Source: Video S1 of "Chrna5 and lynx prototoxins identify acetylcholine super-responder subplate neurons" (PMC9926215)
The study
The authors use transgenic mice to study deep-layer prefrontal neurons expressing Chrna5, the gene for the α5 nicotinic receptor subunit, and their responses to acetylcholine, comparing them with neurons expressing Syt6, a layer 6 corticothalamic marker.

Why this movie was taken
It is an example from two-photon calcium imaging of many neurons at once in layer 6 of an acute medial prefrontal cortex slice from an adult Chrna5-Cre/+ Ai96/+ mouse. Chrna5+ neurons express GCaMP6s (brighter when calcium rises), apparently shown in magenta. Acetylcholine (1 mM, 15 s) is applied to the slice; its timing is not marked in the frames shown. No receptor blocker is mentioned for this movie. Single panel. The methods give 0.9 frames per second and 2.4 pixels/µm (512 pixels would be about 213 µm); whether the file keeps every frame is not stated. No clock or scale bar is visible.

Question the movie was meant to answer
Does GCaMP6s fluorescence in the labelled neurons change when acetylcholine is applied, and in which cells?

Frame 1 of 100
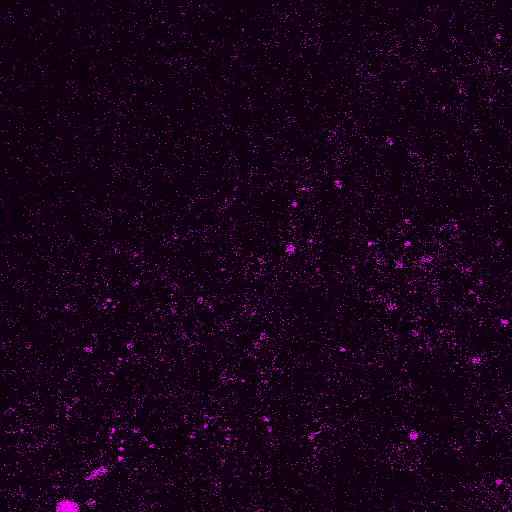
These are probably Chrna5-expressing neurons in layer 6 of the medial prefrontal cortex, an output layer whose cells, in other work, feed back to thalamus and to other cortical layers. Acetylcholine released by basal forebrain axons excites such neurons during attention. It opens nicotinic receptors, where α5 joins α4 and β2 subunits and is known to strengthen currents and limit desensitization, and it also acts more slowly through G-protein-coupled muscarinic receptors. Depolarization and spiking then open voltage-gated calcium channels, and GCaMP6s reports the calcium that enters, with some possibly passing through the receptors or released from stores. Bath acetylcholine will test which labelled cells are recruited, how strongly and for how long; without a known blocker, both receptor families can contribute.

At present most of the population appears to be at low resting calcium, since few cell bodies stand out from the dim neuropil. One soma-sized profile, about 10 µm across, is already bright at the field's edge, beside an elongated bright one. They may be active, calcium-loaded by slicing damage, or strongly expressing the sensor; a single frame cannot separate these. The scattered spots, only a few micrometres wide, are probably processes, parts of somata or autofluorescent lipofuscin, rather than whole active cells.

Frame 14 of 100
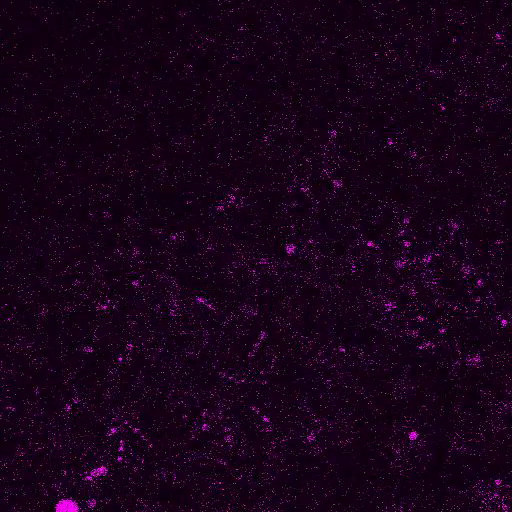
The neurons are still at rest: no additional soma stays bright over this interval, so there is no sign yet that acetylcholine has recruited the population. If every acquired frame was kept, this is about 14 s of quiet. Layer 6 pyramidal cells in slices, cut off from most of their inputs, often fire little, so their calcium stays near its resting level.

The bright soma at the field's edge holds steady and is filled throughout, with no dark nucleus. In neonatal cortical slices, such GCaMP-filled neurons are injured, calcium-loaded cells that take no part in evoked activity (PMC11232372), so slicing damage fits better than separate spike bursts. Much of it sits near the top of the display range, however, so small changes would not show.

The small spots keep their places and average brightness, which suits autofluorescent granules or fixed pieces of processes. A few thin segments, probably dendrites, look more continuous in single frames, but they gain nothing on average, so this is noise rather than dendritic calcium entry.

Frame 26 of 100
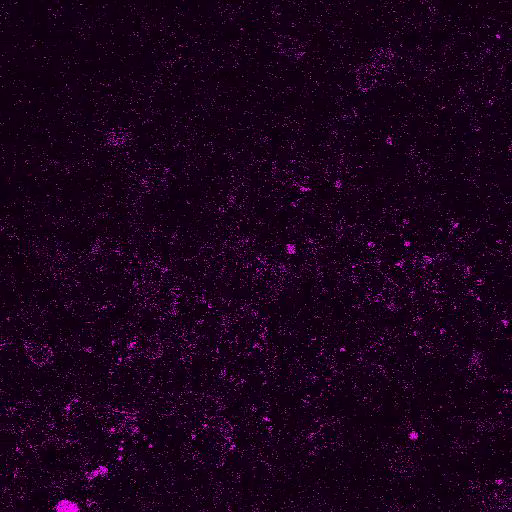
The labelled neurons are probably starting to respond to acetylcholine. They stay near rest through frame 24, then by frame 26 several somata about 10 to 12 µm across emerge from the dark: an adjacent pair, one at the field's margin outlined as a ring, and others scattered well apart. The ring fits healthy cytoplasm, since GCaMP6s is largely excluded from the nucleus, so calcium is rising around it. The neuropil between cells brightens too, probably as dendrites and axons of labelled neurons load with calcium.

The near-simultaneous onset in separate cells, within about 2 s if every frame was kept, suggests a shared drive such as arriving agonist. The margin soma and a far-side soma lead slightly, from about frame 25. Rapid nicotinic depolarization and spiking would suit this, but without the application time, a muscarinic contribution remains open.

The small steady spots keep their position and brightness, so a focus shift is unlikely to be revealing these cells. The already bright edge soma barely changes, consistent with calcium loading, though it is too close to the display maximum for a small rise to show.

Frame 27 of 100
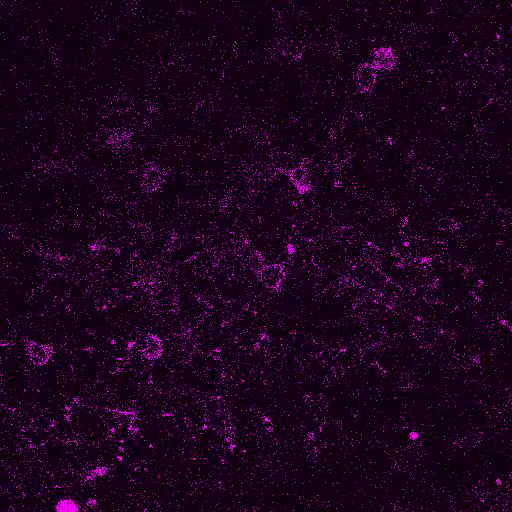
The acetylcholine response is probably spreading through the Chrna5+ population and deepening in cells already recruited. In one frame, about 1 s if none were dropped, the adjacent pair brightens, one cell more than its neighbour, the margin soma roughly doubles its rise, and at least four somata that were faint or undetectable now show cytoplasmic rings around dark nuclei. One is angular and tapers into short processes, as expected of a pyramidal neuron.

A rise this fast fits depolarization driving spikes and calcium entry through voltage-gated channels. GCaMP6s takes a few hundred milliseconds or more to reach its peak, so some of the climb may be sensor lag behind spiking already under way. Unequal brightness could reflect receptor number, agonist access, sensor expression or depth.

The small spots that do not respond keep their average brightness and sharpness, so the new outlines come from calcium entering many separate cells rather than from a change of focus.

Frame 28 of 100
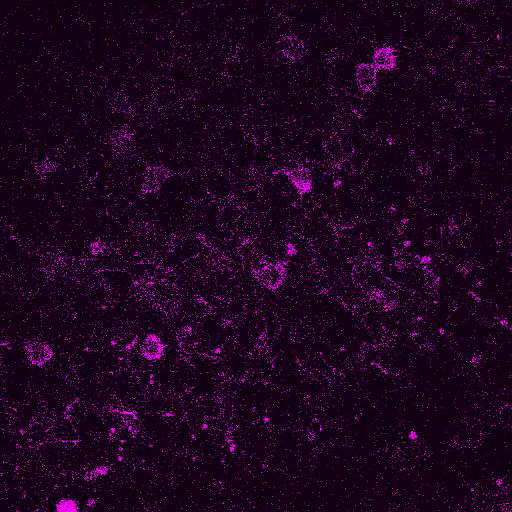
The response is still climbing, but cells differ in pace. Over about 1 s, if no frames were dropped, calcium rises further in both members of the adjacent pair, in a ring-shaped soma with small processes beside it, in the tapering, probably pyramidal, cell and in the central soma. The weak soma beyond the pair, barely visible two frames ago, becomes distinct, and dim cell bodies gain on the far side of the field. The margin soma is already close to levelling, while one far-side soma changes no more than noise allows.

Continued growth beyond the first second suggests that these neurons are still depolarized and probably firing, so that calcium enters faster than pumps remove it, with slow GCaMP6s kinetics adding some lag. The slower cells may receive acetylcholine later as it diffuses into the slice, or may have fewer receptors or a higher spike threshold.

The tapering cell's centre looks partly filled, but its nucleus is too small and noisy in one frame to show nuclear calcium. The edge soma shows no visible change.

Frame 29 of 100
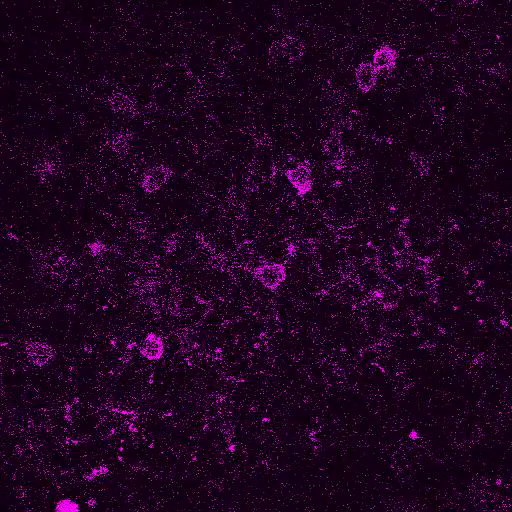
Most Chrna5+ neurons are still gaining calcium, and the slow starters are catching up. The central soma becomes a clearer, brighter cytoplasmic ring, the dimmer member of the adjacent pair rises more than its partner, the tapering and ring-shaped cells climb near to a plateau, and several faint cell bodies on the far side become easier to see. A haze beside the tapering neuron is the first trace of another soma joining. The weak soma beyond the pair has stopped rising, so recruitment remains staggered.

Strong cells holding their signal while weaker ones catch up suggests continuing depolarization and firing, with calcium entry at least matching removal. Slow GCaMP6s decay would also help hold the signal up, so this frame cannot show whether receptors remain fully active. Diffuse neuropil signal has also increased, probably from dendrites and axons of responding cells.

The tapering neuron's dark nucleus is clear, as expected while the sensor reports mainly cytoplasmic calcium. The edge soma shows no visible change.

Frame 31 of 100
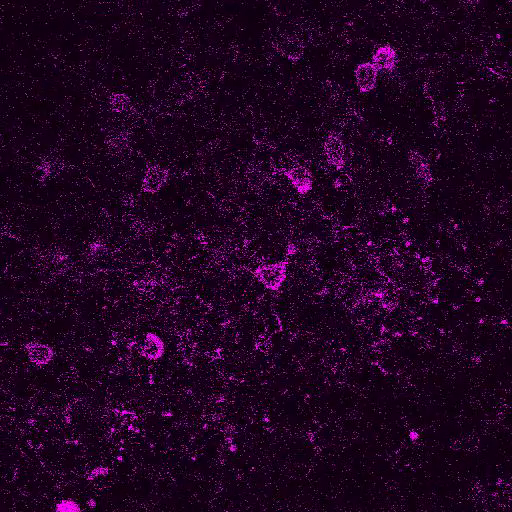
The Chrna5+ response is still broadening, now about 5 s after it began if no frames were dropped. The oval soma beside the tapering neuron goes from a vague haze to a distinct cell body over two frames, and an elongated soma farther out brightens in step. Both reach half their final rise about 3 s after most of the other cells, so they probably received acetylcholine later or needed more depolarization to fire. The early responders stay high, consistent with continued calcium entry plus slow sensor decay.

The central soma now looks triangular, its upper corner reaching toward a bright spot that was already there. A thin segment below it is present in both new frames and may be its dendrite or axon, carrying calcium as the cell fires, though no link to the soma is visible.

The ring-shaped soma is brighter on one side, as it has been since it first stood out. Its nucleus probably lies off centre in this optical section, so the crescent does not mean local calcium loss. The edge soma shows no visible change.

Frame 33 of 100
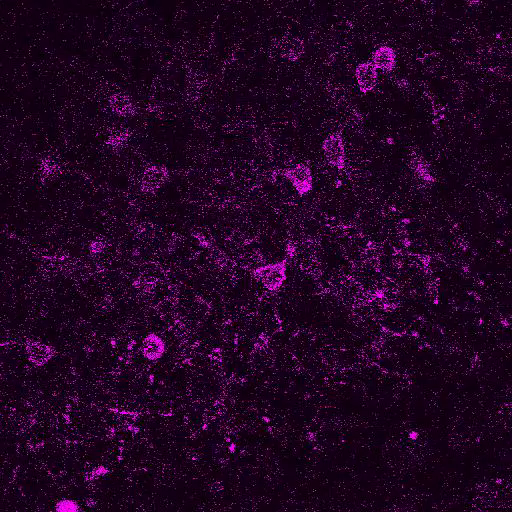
The Chrna5+ response is levelling into a plateau about 8 s after onset, if no frames were dropped. The adjacent pair, the tapering, central and ring-shaped neurons and the margin soma all sit near their maximum with little net change, so calcium entry and removal are probably near balance. The late oval and elongated somata are still climbing, and the far-side somata hold what they have gained, so no clear new recruit appears.

A plateau this long is more than one brief spike burst would usually leave, suggesting continued firing. Nicotinic receptors containing α5 are known to resist desensitization and could sustain it, but muscarinic depolarization could too, and slow GCaMP6s decay would hide a modest slowdown in firing.

Single frames still make some rings look open or patchy, but averaged over neighbouring frames the cells keep their shape and the small spots stay sharp. These are photon-noise fluctuations rather than local calcium losses.

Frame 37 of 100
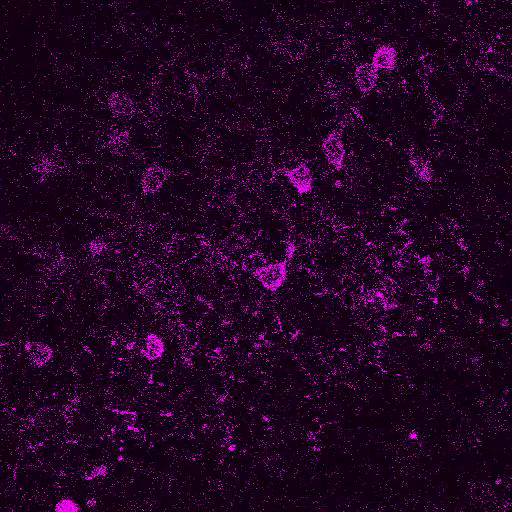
The Chrna5+ neurons hold their calcium plateau, now about 12 s after onset if no frames were dropped. The tapering and central triangular neurons, the ring-shaped soma and both members of the adjacent pair are at or near their maximum, and the late oval soma has joined them, so calcium entry probably still keeps pace with extrusion. The weak soma beyond the pair flickers in single frames but keeps its average signal. With a 15 s application, acetylcholine could still be bathing these cells, so the plateau cannot yet show whether firing outlasts the agonist.

There is no sign yet of desensitization: no responder falls clearly in this interval, and the neuropil is also near its peak. Balanced inward drive and extrusion would give this picture, as would a sensor close to saturation.

The central neuron's upper corner now runs almost continuously past the bright spot as a thin process, probably its apical dendrite, brightening along with the soma. The spot itself gains little, so it may be a separate body lying over the dendrite rather than part of it.

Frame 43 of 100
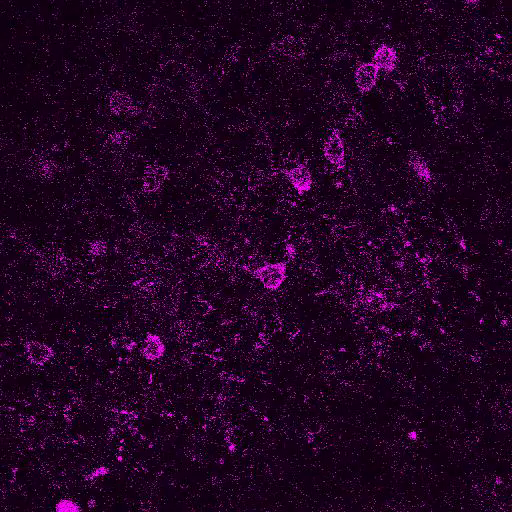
Most Chrna5+ responders keep their calcium high about 19 s after onset, if no frames were dropped, while a slight decline begins in some. The central triangular neuron, the tapering and oval cells and the adjacent pair stay within about 5% of their maximum, mostly as cytoplasm around dark nuclei. A 15 s application may have ended by now, but washout from the slice is slow, so lingering acetylcholine could still drive firing. Slower muscarinic signalling could also prolong it, and GCaMP6s decay adds some persistence.

By contrast, the margin soma and the weak soma between the far-side cells and the tapering neuron lose roughly a tenth to a sixth of their rise, the ring-shaped soma slips a little, and the diffuse neuropil dims slightly. These cells have probably slowed their firing, so extrusion outpaces entry. The small steady spots keep their brightness, which argues against a focus change.

The central neuron's dendritic link persists through most of the interval, strengthening its identification as a pyramidal cell.

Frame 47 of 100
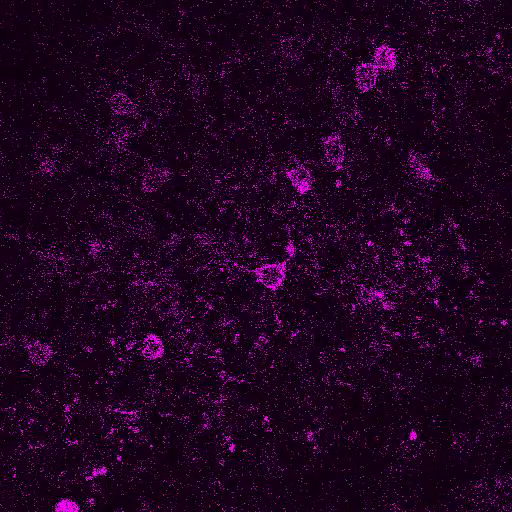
The Chrna5+ responders are now separating, about 23 s after onset if no frames were dropped. The adjacent pair and the central triangular neuron change little, so in them entry probably still nearly balances extrusion. The oval, tapering and ring-shaped somata lose about 10 to 17% of their rise over these four frames, and several far-side somata and the neuropil slide with them. Their firing is probably slowing as acetylcholine washes out, or their receptors are beginning to desensitize; this movie cannot tell these apart.

The oval soma, one of the last to respond, is already among the cells falling, so a late start has not bought it a late finish. A difference in receptors, excitability or calcium handling would explain that more easily than the time the agonist arrived.

The central neuron looks clearly pyramidal: its apical process continues past the bright spot, and the thin segment below its base, probably a basal dendrite or axon, also remains bright.

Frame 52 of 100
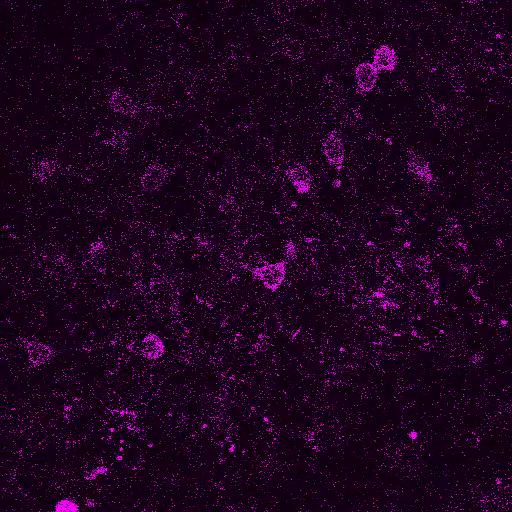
The Chrna5+ decline is now plain in many cells about 29 s after onset, if no frames were dropped, while a few hold out. The adjacent pair and the central triangular neuron keep about 90% of their rise. The oval, tapering and ring-shaped neurons and the margin soma have slid to about two thirds to three quarters, and the weak soma on the tapering neuron's far side has fallen to about half. Firing that outlasts the application in the strongest cells would suit slow washout or muscarinic drive, though the unmarked application time leaves this unproven.

The neuropil drops to roughly 60%, and the central neuron's apical link and basal segment weaken while its soma stays bright. Thin processes have much membrane for their volume and can clear calcium quickly, so slower firing may show there first. The small steady spots keep their brightness, so a focus change does not explain it, but these segments are few and noisy.

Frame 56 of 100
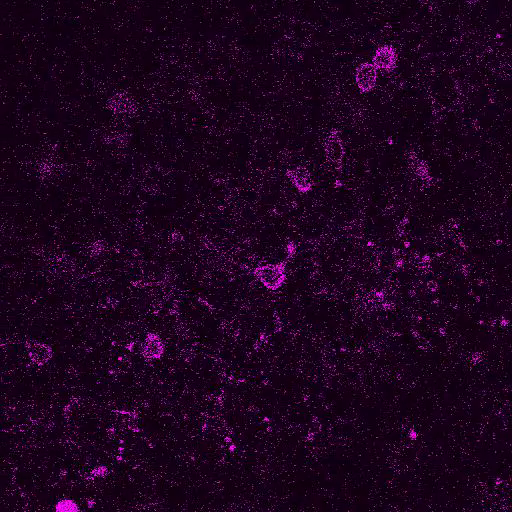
The Chrna5+ response is declining unevenly, about 33 s after onset if no frames were dropped. The oval soma passes half of its maximum near frame 53 and is only a thin cytoplasmic ring at about a third by frame 56. The tapering neuron falls to about half, leaving its denser lower cytoplasm visible, and the weak soma on its far side keeps less than a quarter. Firing has probably slowed as acetylcholine washes out, so membrane pumps, sodium–calcium exchange and store uptake remove calcium faster than it enters.

The adjacent pair and central triangular neuron keep bright rims but have started down too, to roughly three quarters of their rise. They may still be firing, with stronger nicotinic or muscarinic drive, though near-saturated sensor would also mask an early fall.

The central neuron's nucleus stays dark and its basal segment remains visible, while the link toward its apical dendrite is weaker. The small non-responding spots stay steady, so this is real calcium recovery rather than loss of focus.

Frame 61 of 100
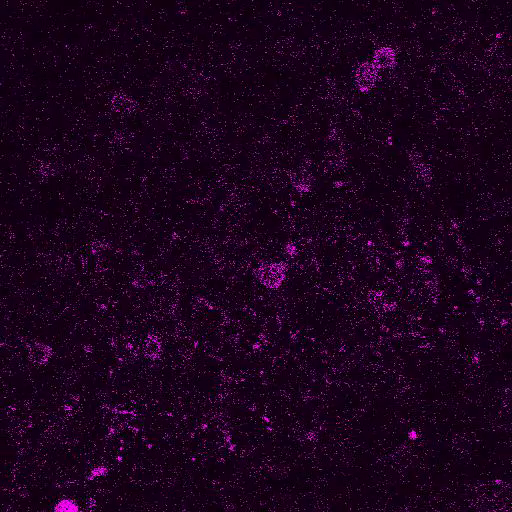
The calcium decline has now reached the strongest Chrna5+ responders, about 39 s after onset if no frames were dropped. The oval soma, already a thin ring, dissolves almost into background, the tapering neuron shrinks to a faint patch, and the ring-shaped soma drops to a weak outline at about a third of its rise. The adjacent pair and the central triangular neuron also dim, to roughly 60 to 80%, but remain the clearest responders. As acetylcholine washes out, firing has probably slowed or stopped, so pumps, exchangers and stores clear calcium faster than it enters. Cells that fade late may have had more residual drive, a larger calcium load or a more saturated sensor.

The pair's and central neuron's rims look rougher, as expected when a weaker signal meets the same noise. The non-responding small spots stay as sharp and bright as before, so the dimming across many separated cells is real recovery. The margin soma and some fainter far-side somata still hold about half their rise, so recovery is incomplete and does not simply follow brightness.

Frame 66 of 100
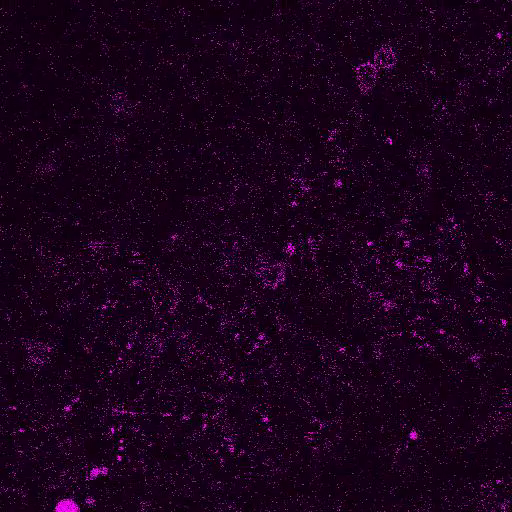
The Chrna5+ neurons continue back toward resting calcium, about 44 s after onset if no frames were dropped. The adjacent pair dims gradually to thin cytoplasmic rings around dark nuclei, and the central triangular neuron falls alongside it, smoothly, to a partial outline at about a third of its rise. The ring-shaped soma sinks into haze and the tapering neuron's remnant breaks into specks. This is probably calcium clearance with little firing left to oppose pumps and exchangers. The margin soma and one far-side soma, never the brightest, still keep about 40% of their rise, so the slow tail is not confined to the strongest cells.

The bright spot beside the central neuron hardly dims as its soma does, and it was bright before the response. It is therefore probably an overlapping autofluorescent granule or a separate, strongly labelled body rather than calcium-loaded apical dendrite. Small spots that never responded keep about their starting brightness, so bleaching cannot explain the decline; the edge soma is too near the display maximum to serve as a good test.

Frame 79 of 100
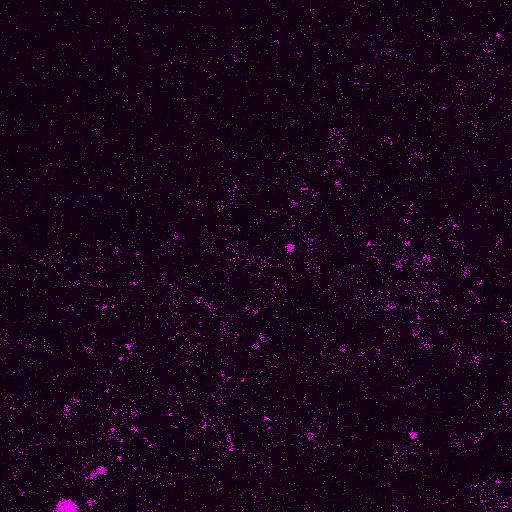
The Chrna5+ somata have returned to about their resting calcium, roughly 59 s after onset if no frames were dropped. The central triangular neuron is a partial outline at frame 68 and almost gone by frame 70. The margin soma, a far-side soma and the pair's dimmer member have the longest tails, each down to about 15% by frame 75 and near rest by frames 77–79; the pair's brighter member gets there a few frames sooner. These fades, taking about 14 s or more in the pair, are slower than GCaMP6s usually decays after a brief burst, so firing probably tapered with acetylcholine washout, or a large calcium load took time to clear.

Somatic recovery argues against lasting calcium overload and fits reversible cholinergic excitation. It cannot separate nicotinic from muscarinic drive. A few thin processes near the edge soma lag behind: at least two still hold about half of their rise at frame 79. They may be dendrites or axons that clear calcium slowly, or belong to cells outside the imaged plane that are still active.

The bright spot beside the central neuron outlasts its soma. Other non-responding spots have lost less than about a tenth of their brightness, so bleaching or drift is too small to explain the recovery.

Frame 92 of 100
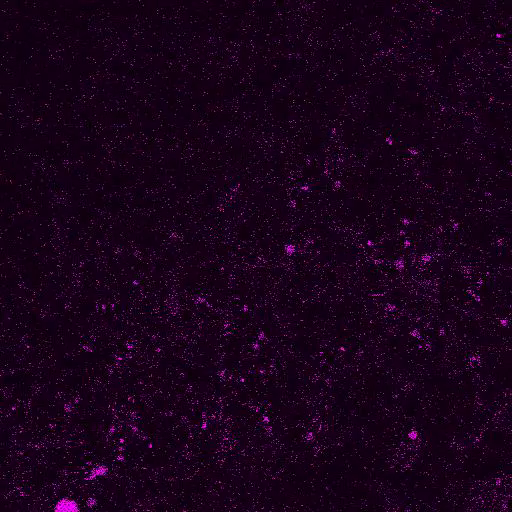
The Chrna5+ somata stay at about resting calcium, now roughly 73 s after onset if no frames were dropped. No responding soma reappears in these 14 s or so: the places where the adjacent pair, the central triangular neuron and the tapering neuron lay show only speckle. The acetylcholine drive has therefore probably washed out or fallen below what makes these cells fire, with no sign of rebound or persistent bursting. Isolated spikes could still be lost in noise at this frame rate. The quiet also suggests that these cells restored their calcium balance, although only a second application would test whether their receptors are ready to respond again.

The last remnant of the response lies outside the somata: two short, thin processes fall from about half to about a quarter of their rise. Calcium there clears far more slowly than in the cell bodies, or their parent cells, out of plane, stayed active longer.

The bright edge soma and the spot beside the central neuron's former position persist, as they did before the response. A row of small beads near the edge soma flickers but keeps its place, perhaps a varicose process or autofluorescent granules rather than renewed activity.

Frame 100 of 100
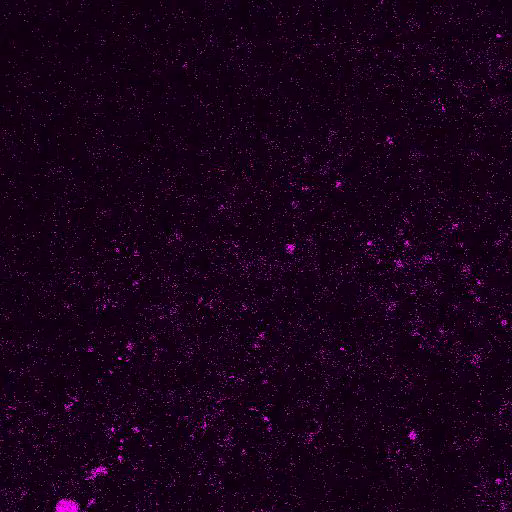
The Chrna5+ somata remain at about resting calcium to the end of the movie, roughly 82 s after onset if no frames were dropped. No responding soma returns in these last 9 s or so, and the faint clusters that come and go are no larger than noise, so there is no sign of a delayed second wave of firing. The two slow thin processes have also nearly settled. The small non-responding spots stay close to their starting brightness, which argues against lost sensitivity or a large focus shift hiding active cells.

Across the whole recording, scattered labelled somata gained calcium within seconds, kept more than half of their rise for about 26 to 41 s depending on the cell, and then recovered at different rates. That fits a strong, reversible cholinergic excitation that probably outlasted the 15 s application, through slow washout, lasting receptor drive or slow calcium clearance. Without blockers, the nicotinic and muscarinic shares, and the part played by α5 itself, remain open.

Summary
Layer 6 neurons, probably Chrna5-expressing, respond to acetylcholine through nicotinic receptors, which α5 is known to strengthen, and through slower muscarinic receptors; blocking either family often stopped acetylcholine-driven spiking in layer 6 (PMC5758509). Depolarization and spiking then admit calcium, which GCaMP6s reports. Times assume that every frame was kept at 0.9 per second.

For the first 27 s or so, the cells stayed near resting calcium. By frame 26 (28 s) several separate somata brightened almost together, with cytoplasmic rings around dark nuclei; most reached half their rise by frames 26–28, the oval and elongated neurons about 3 s later. About 13 somata were visible on a plateau from roughly frame 33 to 43 (36–47 s), where calcium entry probably balanced removal. The oval, tapering and ring-shaped neurons declined steadily from about frame 44 and passed half between frames 53 and 58 (58–63 s); the adjacent pair and central neuron held about 90% to frame 52 and passed half at frames 62–64. The last somata were near rest by about frame 79 (87 s), and none returned by frame 100 (110 s). The excitation was strong but reversible, probably ending as agonist washed out and pumps cleared calcium.

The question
Yes, fluorescence changes: about 13 labelled somata and much neuropil brighten and recover. The strongest are the adjacent pair and the ring-shaped, tapering and central triangular neurons; the oval neuron joins later. Frame 1 against frames 28 and 43 shows the rise; frames 61 and 100 show recovery. The already bright, filled edge soma does not visibly change, but it sits near the display maximum. Silent labelled cells may be too dim to count.

The movie answers clearly which visible cells change, but only partly whether acetylcholine caused it: the application time is unmarked and no vehicle trial is shown. Focus and bleaching are poor explanations, because small non-responding spots move by less than 1 µm and keep about 90% or more of their brightness. Without blockers, it cannot assign receptors or show α5's role.

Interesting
1. Onset and recovery do not follow one order. Across 14 measured responders (the somata and one small compact body), rise time and fall time are uncorrelated. The oval neuron starts late and fades early although it lies between early starters, while a far-side soma starts late and fades late. Agonist diffusion alone explains this poorly, so receptor mix, excitability or calcium handling may differ; moderately sure. The touching pair is not unusually alike, so it gives no evidence of coupling. Repeated applications, blockers and patch recording could test the cause.

2. Two thin processes keep about half of their rise at frame 79, when the somata are near rest, and decline until the end. Slow local clearance or parent cells still active out of plane could explain this. I am fairly sure of the pattern, unsure of its cause. Tracing the processes in a z-stack would help.

3. In the companion recording, probably of Syt6+ cells, 14 measured somata rise more gradually, reaching half at frames 29–37 against 25–30 here, and keep 17–43% of their peak at its end. Faster onset and fuller recovery in Chrna5+ cells would suit a larger nicotinic share. With one recording each and unmarked applications, confidence is low; matched trials with atropine and a nicotinic blocker would test it.

